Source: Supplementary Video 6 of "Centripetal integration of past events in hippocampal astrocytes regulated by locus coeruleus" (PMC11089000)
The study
The authors use two-photon calcium imaging in hippocampal CA1 of adult, head-fixed mice on a treadmill, and ask how astrocyte calcium relates in space and time to behaviour, arousal, neuronal activity and noradrenaline signalling.

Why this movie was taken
Laser power was kept moderate, so single-pixel traces are noisy; the movie shows the image processing used before pixel-by-pixel analysis. Astrocytes in stratum oriens express the calcium sensor GCaMP6s from a virus with a GFAP promoter (greyscale, brighter when calcium rises); rare interneurons can also be labelled. The movie has two parts, each with two side-by-side panels of the same field. First part: left, 140 s of raw recording; right, the same data denoised with DeepInterpolation, a deep network using the 30 frames before and after each frame. Second part: left, raw data smoothed in time (Gaussian, s.d. 10 timepoints); right, denoised. Single-plane imaging in the study ran at 30.88 Hz; this movie's playback speed, scale and mouse genotype are not stated.

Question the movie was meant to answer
How does the same astrocyte recording look raw, smoothed in time and denoised, and what structures and brightness changes can be followed in each?

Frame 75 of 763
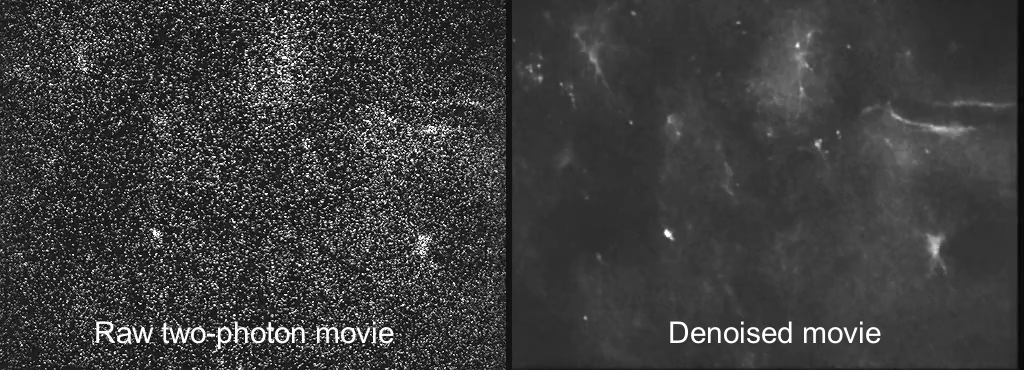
Astrocytes in stratum oriens of CA1 fill the space between pyramidal-cell basal dendrites and axons, each with a soma, a few thick branches, a cloud of processes too fine to resolve, and endfeet on blood vessels. From other work, their calcium rises over seconds, largely by IP3-driven release from the endoplasmic reticulum. Noradrenaline released during arousal, acting on alpha-1 receptors, is a strong trigger and can recruit many astrocytes together; small local events also occur in single processes. The movie tests how much of this can be followed pixel by pixel when GCaMP6s yields few photons.

Most of the tissue is dim here, which fits astrocytes largely near resting calcium. One astrocyte near the top shows bright branches inside a hazy territory, probably its fine processes, and may have raised calcium; another, toward the lower right, shows a compact soma with stubby branches. The long, smooth, curved strands beyond the hazy cell are probably endfeet along a vessel, although interneuron processes are possible. The small bright spots could be active processes, sensor aggregates or lipofuscin. The raw panel shows only the brightest of these above photon noise. A single frame cannot separate high calcium from strong sensor expression; only later changes in brightness can.

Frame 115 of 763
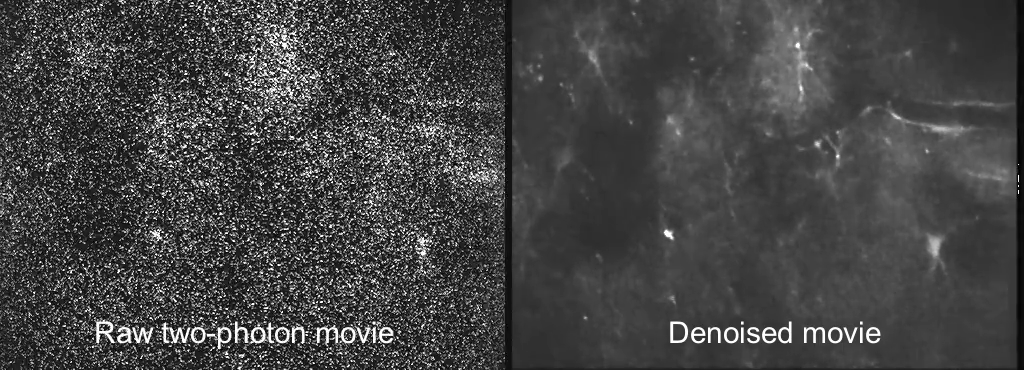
Calcium is now probably rising in many astrocytes at once, mostly in their processes. Little changed at first; then, late in the interval, haze brightened across much of the field, first faintly and then clearly. Because the raw panel also brightens, the denoising network did not invent this. In the hazy astrocyte near the top, the main branch now stands out along its length; forked processes near the curved strand light up, as does another strand at the tissue's right side. A shared trigger such as arousal-linked noradrenaline would explain so wide a rise, but behaviour is not shown.

The soma at lower right and the compact bright spot to its left barely brighten, so the change is not uniform. Thin processes, with little volume for the calcium entering them, may respond before somata. However, the soma's outline has changed and some upper-left puncta have faded, so a small focus shift from brain movement may contribute to the newly visible branches.

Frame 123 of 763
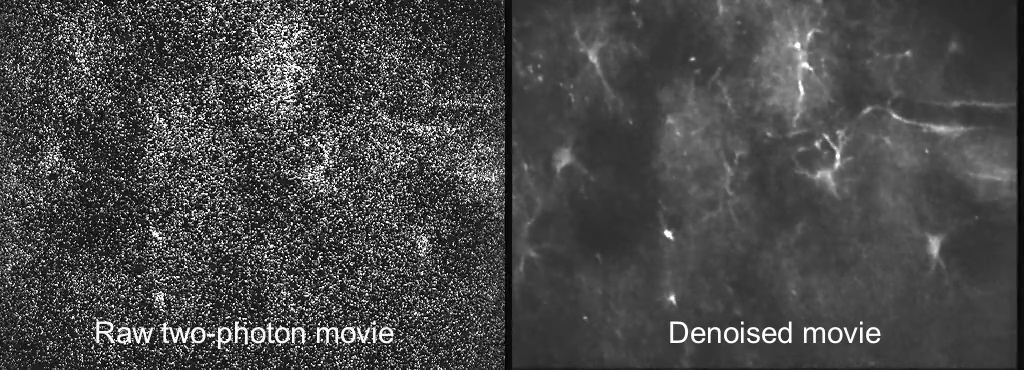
Calcium is now high in the somata of several astrocytes, after first rising in their processes. The clearest case is the astrocyte beside the curved strand: its forked processes were already bright, then its soma lit up at their base about 2 s behind, and short branches appeared on the other side. The raw panel shows the same soma emerging from noise. Somata at the left and upper left also brighten with their branches, while the hazy cell's main branch brightens further.

This process-to-soma order fits inward spread, in which IP3 receptors sensitised by calcium release more of it from neighbouring endoplasmic reticulum. In cortical astrocytes of running mice, too, processes lead somata by a few seconds (PMC10278990). Alternatively, each compartment may answer one shared trigger, with the bulkier soma lagging; denoising across neighbouring frames blurs the exact delay.

The bend of the curved strand, linked to this cell, begins to brighten behind the fork. The lower-right soma still barely responds, so recruitment to the soma is selective. Its shape holds steady, making a focus shift a weaker explanation for this interval's changes.

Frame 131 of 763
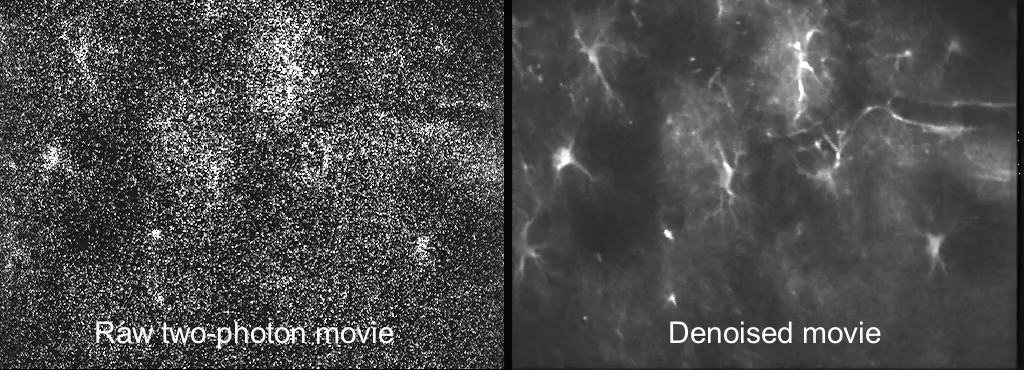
The calcium rise is now peaking at different times in different astrocytes. In the mid-field cell, fine branches and surrounding haze were already bright and are near their crest; its soma then climbs steeply, and the raw panel shows the same patch emerging. This is a second case of processes leading the soma, here by about 5 s. Somata at the left and upper left brighten further, with more of their branches standing out, and a cell at the left edge joins them.

Meanwhile the astrocyte beside the curved strand reaches its peak part-way through, and by the end its soma and forked branches have only begun to dim. Release there is probably easing as IP3 receptors close, so that SERCA pumps and export across the plasma membrane start to catch up.

Continued rise in some cells while a neighbour levels off argues against a simple global brightness change, though a slight focus shift could contribute. A shared trigger with cell-specific delays fits better than one wave crossing the field, since no clear front is visible.

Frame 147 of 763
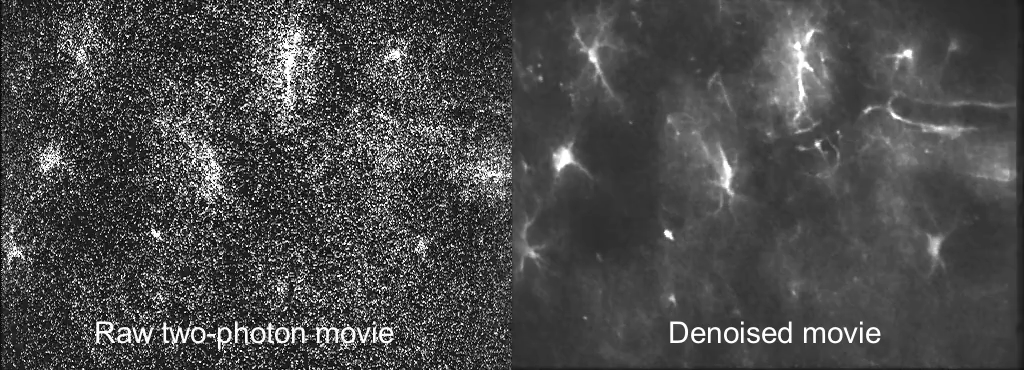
Calcium activity is now moving from one set of astrocytes to another. The mid-field cell's soma brightens further and then eases slightly, while the haze of fine processes around it is already fainter, so the soma both rises and falls later than the processes. A small astrocyte at the upper right is recruited late: its soma and short branches brighten steadily, and the raw panel ends with a clear spot there. The left soma and the hazy top astrocyte stay high, so calcium release there probably still outpaces clearance.

The astrocyte beside the curved strand loses its soma and most of its forked branches, which fits calcium recovery. However, its link toward the strand also disappears, and the raw image's edge shifts as different structures come and go, so brain movement is probably changing the focal plane. That makes the earlier dismissal of focus shift too strong, and this cell's decline is ambiguous. Movement would fit a locomoting, aroused animal, but behaviour is not shown.

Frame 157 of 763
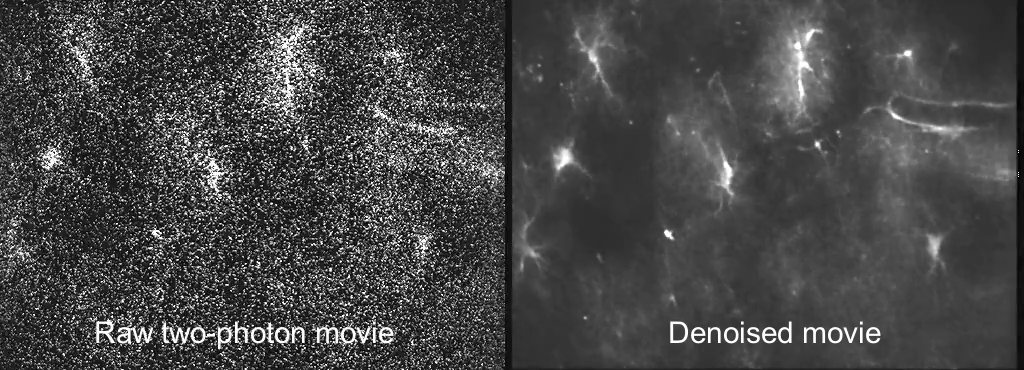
Calcium is now falling across much of the astrocyte network, earliest and most evenly in the fine processes. The haze between cells and along the tissue's right side thins, and the late-recruited upper-right astrocyte dims in its soma and short branches, so its rise was brief. The soma at the left edge also fades. By contrast, the mid-field soma stays bright as its surrounding haze weakens. Probably the thin processes, with much membrane for their volume, clear calcium sooner, while the soma's larger store and volume prolong its signal.

Beside the curved strand, the curled processes disappear, leaving a compact spot. The strand's lower limb behaves differently: it has brightened slowly throughout the rise and reaches its own maximum now, about a quarter above its quiet level, so its signal is not constant. If it is endfoot, calcium there may peak later than in the cell bodies. The raw field's shifted edge shows that the tissue moved sideways, and the lower-right soma sharpens slightly, so a focal change may explain part of the strand's gain and some of the losses. The widespread haze decline, however, fits recovery better.

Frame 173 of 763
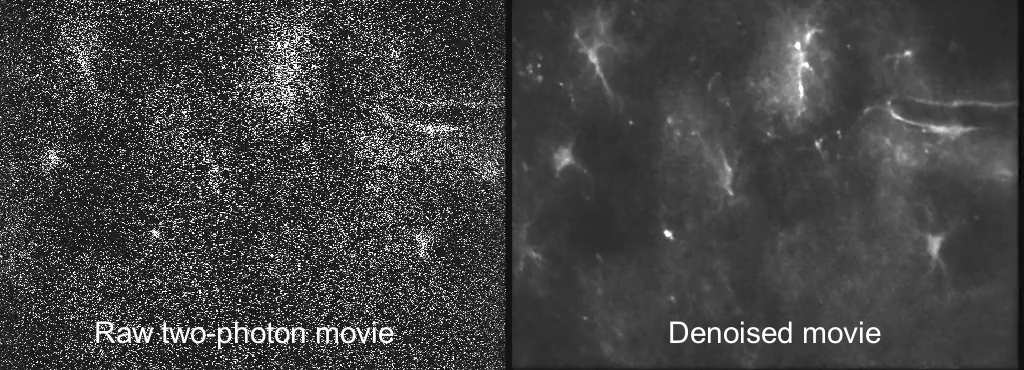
Calcium recovery now reaches the somata that had stayed high. The mid-field astrocyte's soma fades steadily to a thin remnant, and its raw patch nearly vanishes; the left soma, the left-edge cell and the upper-right cell also dim. The mid-field soma's persistence was therefore a delay of the same decline its processes had already begun, as expected if pumps clear a larger volume more slowly.

Recovery is not uniform. The hazy top astrocyte keeps a bright branch and territory in both panels, so release there probably continues. Just below the curved strand, a patch of diffuse fine processes holds and brightens slightly while the somata fade, probably a local calcium rise. The strand's lower limb has passed its late maximum and dims near its bend, though its far stretch stays bright, so a delayed endfoot signal may now be clearing too.

The spot left beside the strand fades to its quiet level, as a recovering process would, although it could also have left focus. The compact spot left of the lower-right soma and that soma itself change little, arguing against a global loss of light; this steadiness favours an aggregate or lipofuscin in that spot.

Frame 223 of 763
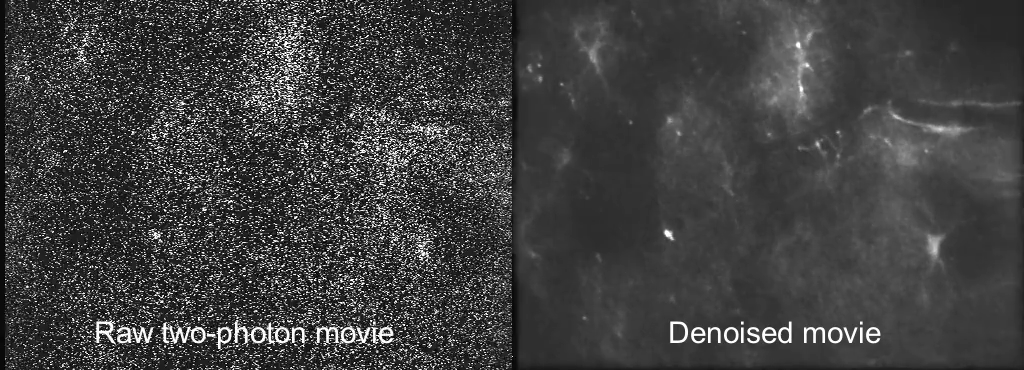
Most astrocytes are now returning toward resting calcium, while one cell becomes active again. The mid-field soma is lost into its faint haze and the left soma fades smoothly until it is almost gone; the left-edge cell holds, even regaining a little, before it and the upper-left branches fade. The hazy top astrocyte holds out longest, but its main branch finally thins and dims while the surrounding territory remains visible. Release there is probably now falling behind clearance.

Against this decline, the astrocyte beside the curved strand has a second, smaller rise. Its fork and the curled processes reappear as a loop, and the soma at their base follows faintly a little later before the loop breaks into fading beads. The raw panel briefly shows the same arc, so denoising did not invent it. Fork and soma both regain roughly half the contrast they had in the large rise, which fits a weaker repeat of the same process-to-soma response rather than release confined to a process. The cell's neighbours do not join clearly, so a local trigger is likely. The lower-right soma and the compact spot near it remain steady, but brain movement continues, so passage through focus remains possible.

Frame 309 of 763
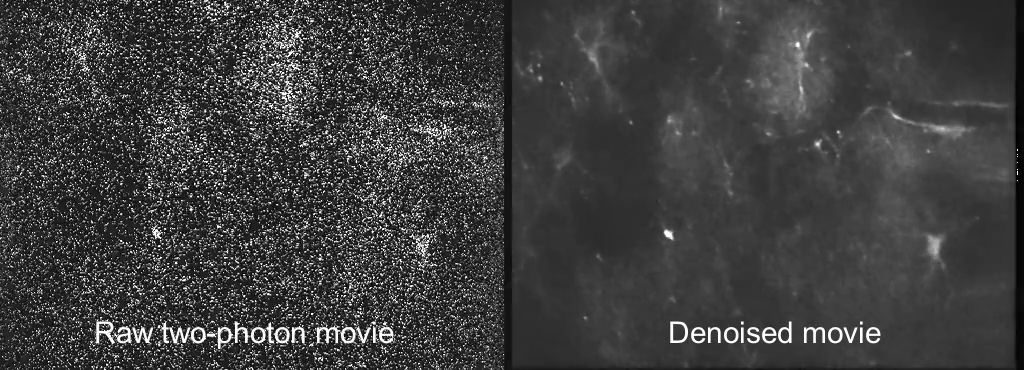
A weak calcium rise now touches several astrocytes, and then the tissue quiets. It is clearest in the astrocyte beside the curved strand: the bend, the link and the forked branches brighten within about a second of each other, and the soma at their base follows to about half its earlier contrast; the raw panel shows the same path. The bend fades first, then the branches, leaving beads. The small upper-right cells, the strand at the tissue's right side and the top astrocyte's territory brighten at the same time, and thin mid-field branches and the left soma regain a little later, so a weak shared trigger is likely. The event coincides with one of the largest sideways displacements of the brain, which fits a brief movement with arousal but also means refocusing could add to it, especially at the sharply flaring bend. The lower-right soma keeps its shape.

Later, a small patch at the upper edge of the mid-left haze briefly brightens in both panels, with no spread to neighbouring cells, probably a local release event. The hazy top astrocyte dims further toward its quiet level while most somata stay dim. Lateral drift continues, so faint branches sharpening near the end are weak evidence of activity.

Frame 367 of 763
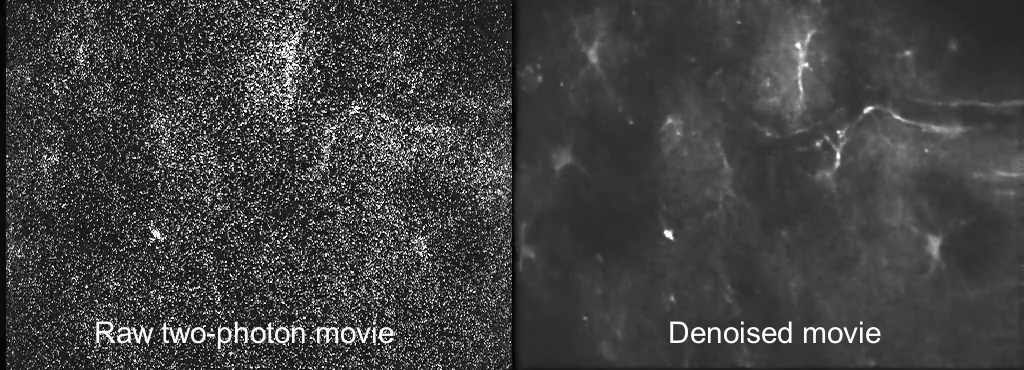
The astrocyte network stays near rest for most of this interval and then enters a new calcium rise. Early on, a faint event passes: the loop and soma beside the curved strand, the left soma and the smallest upper-right cell brighten weakly and fade, while the field edge is nearly steady, so a small calcium rise is more likely than movement.

Near the end, the strand's bend, the link and the forked branches of the same astrocyte brighten within about a second, along with the strand at the tissue's right side, while the soma at their base is still only faint. The raw panel shows the bend and descending branch, so the network did not invent them. The haze around the top astrocyte and in mid-field brightens over the same stretch, and the top astrocyte's main branch strengthens gradually and then further. Haze and branches again lead while most somata remain dim, as at the start of the large rise.

However, the raw field has just shifted sideways, the lower-right soma has narrowed and dimmed, and the upper-left puncta have faded, so some structures, the bend most of all, have probably also come into focus. Locomotion could both move the brain and release noradrenaline, but behaviour is not shown.

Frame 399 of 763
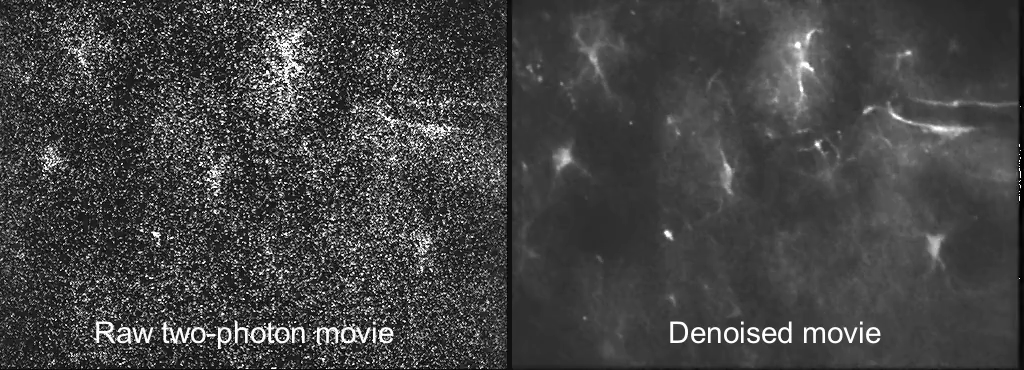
A second calcium rise has now spread through many of the same astrocytes, so the first was not a one-off. The astrocyte beside the curved strand leads again: its branches are already bright, its soma and a loop of processes light up nearly as strongly as before, and then the soma fades. The left soma strengthens meanwhile, and the mid-field cell brightens in its haze and branches before its soma emerges last, about 3 s behind; the raw panel shows all three somata. In the left and mid-field somata this rise is less than half as large as the first. By the end the mid-field haze has largely thinned while its soma is at its brightest, so the soma again lags at both ends of the event. The repeated order fits a shared trigger, probably arousal-linked noradrenaline, with each cell's delay set by its receptors and stores rather than by a travelling wave.

A bright patch at the tissue's right side is probably another active soma, carried briefly into the field as the brain shifts sideways and then out again. The field swings to both sides, as in a moving animal, yet the first soma appears at opposite offsets, so movement alone explains its rise poorly. Its final loss, together with its link to the strand, while the lower-right soma and both limbs of the strand sharpen, probably includes a focus change.

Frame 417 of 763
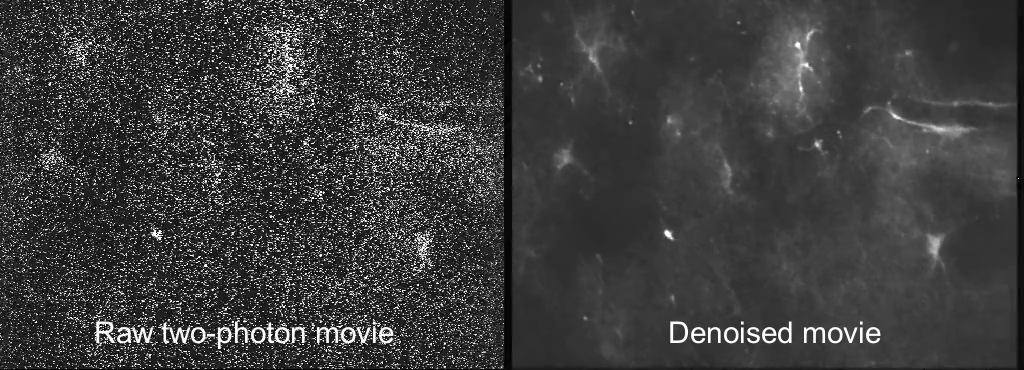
The second calcium rise is now being cleared, and the somata recruited last are already fading. The mid-field soma dims steadily to a thin remnant, the left soma declines alongside it, and both weaken in the raw panel. The mid-field haze had already thinned before this fall began and soon reaches its quiet level while the soma is still bright, so the soma again trails its processes, as in the first decline. The processes beside the curved strand shrink back to a compact spot, as they did after the first rise, and the strand itself passes a brief maximum and dims.

During this decline, a small patch at the upper edge of the mid-field haze brightens and then fades in both panels, without reviving the soma below. A patch in about the same place flared earlier, so it may be a release-prone process site or a neighbouring cell.

The hazy top astrocyte is still the brightest cell, but its branch and territory fall about as fast as the other somata this time, unlike its long persistence after the first rise. The lower-right soma changes only slightly, so light loss explains this decline poorly, although the strand's brief sharpening suggests some focus drift.

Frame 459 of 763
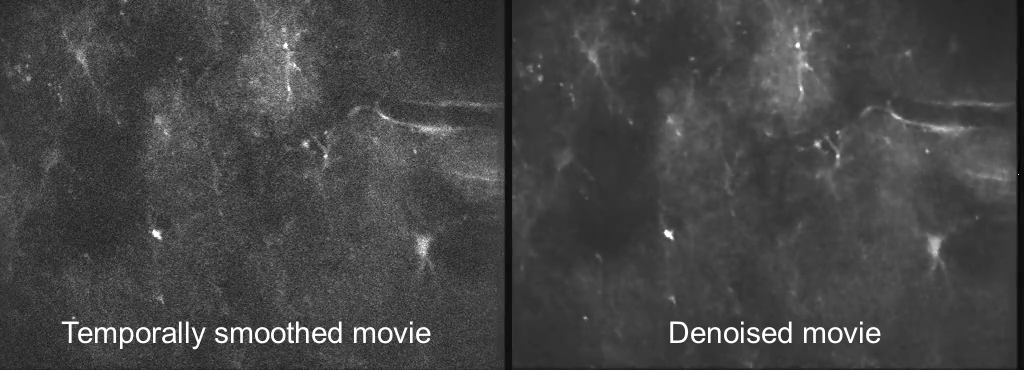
The astrocytes are probably starting the first large calcium rise again, because the second part of the movie seems to replay the same recording. The abrupt dimming of the left soma and the hazy top astrocyte's branch at the switch is therefore a cut, not calcium clearance, and this rise should not be counted as a third response.

After the switch the tissue stays quiet, with the curved strand and the lower-right soma steady. Then haze brightens around the top astrocyte, at mid-left and below the strand. The forked processes beside the strand follow, faint at first and then bright, and a second strand appears at the tissue's right side, as before. Temporal smoothing, without the network, shows the same haze and branches, so both are real fluorescence. Haze leading fits release beginning in fine processes, while somata remain dim. The fork's sudden sharpness, with the lower-right soma slightly narrower, may still include a focus shift.

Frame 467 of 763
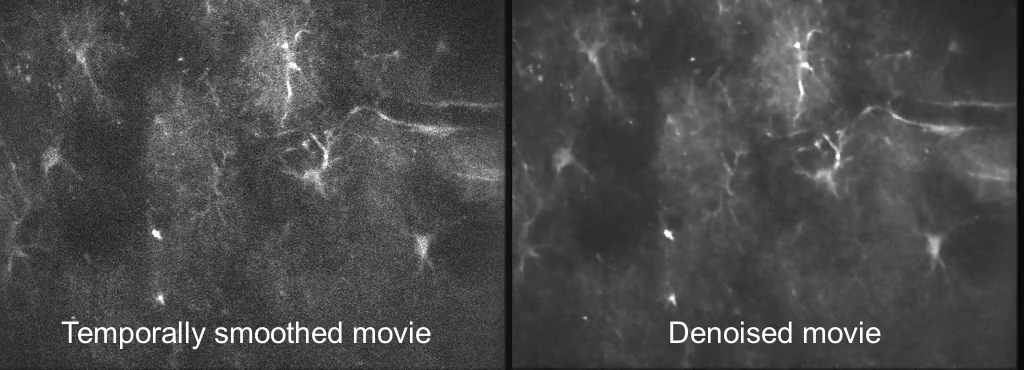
The replayed rise now reaches the soma of the astrocyte beside the curved strand, and temporal smoothing confirms that its processes lead. The fork is already bright when the soma appears at its base as a faint wedge; the soma then brightens steadily as short branches and the curled loop emerge. Symmetric smoothing blurs onsets but should not reverse their order, so the lag is unlikely to be a denoising artefact. This is still one event seen twice, not new evidence of repetition, and inward spread and slower filling of a bulky soma both remain possible.

The hazy top astrocyte's main branch strengthens and its lower end becomes visible, while mid-field branches sharpen without a clear soma. The left soma and left-edge cell brighten later, consistent with cell-specific delays in noradrenaline or other shared drive. The lower-right soma and upper compact spot barely change, so a field-wide brightness change is unlikely, though slight refocusing could still sharpen thin branches.

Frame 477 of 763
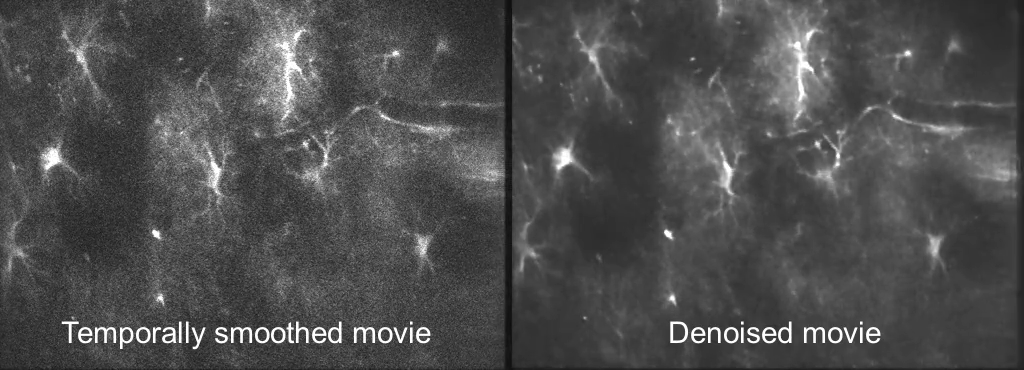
The astrocyte network is now handing over within the replayed rise: the first cell recruited passes its peak while calcium climbs in the somata of later ones. The mid-field cell's haze and thin branches were already bright and now crest; its trunk then strengthens and its soma fills steadily. The signal therefore becomes most intense in the soma while the processes have stopped gaining. This fits release shifting into the cell's core, or a bulkier soma filling last. The left soma brightens strongly over the same period, and the left-edge cell and upper-right cells more modestly.

Beside the curved strand, the soma and fork peak and then begin to fade in both panels, but a spot on the curled processes stays bright, so this cell's compartments do not recover together. Opposite changes in cells so close together again favour cell-specific timing under one trigger. The top astrocyte's main branch thickens and side branches emerge, consistent with continuing release. The lower-right soma barely changes, and the thin forked process above the mid-field cell sharpens along with the calcium rise, so it is probably another responding process, though a slight focus shift could contribute.

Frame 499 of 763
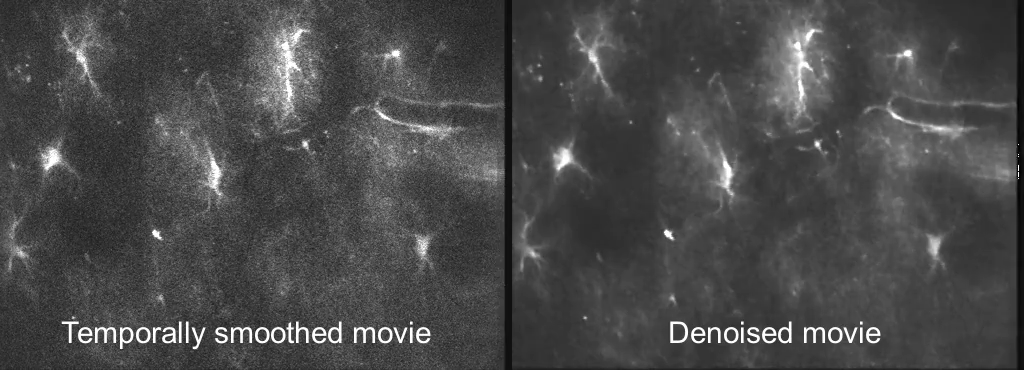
The astrocyte beside the curved strand now loses nearly all its calcium-dependent signal, while its later-recruited neighbours hold theirs. Its link and fork arms fade first, then the soma and the limb joining it dim together over several steps, in both panels. The mid-field soma stays bright meanwhile, but its haze and lower branches thin, again fitting quicker clearance from fine processes. The left soma and top astrocyte ease only slightly at the end, so release there probably still nearly balances pumping.

The small compact spot near the lower edge fades steadily alongside the first cell. It lit up with that cell too, so it is probably another calcium-responding process or small soma rather than a marker of focus. Some focus change may still contribute, since the strand's upper limb sharpens as its link is lost and the lower-right soma changes outline, but a gradual fall spread over about 12 s is mainly what recovery would give.

The bright spot left beside the first cell persists with its own short process, so it may belong to another structure; my claim that this cell's compartments recover separately is weaker.

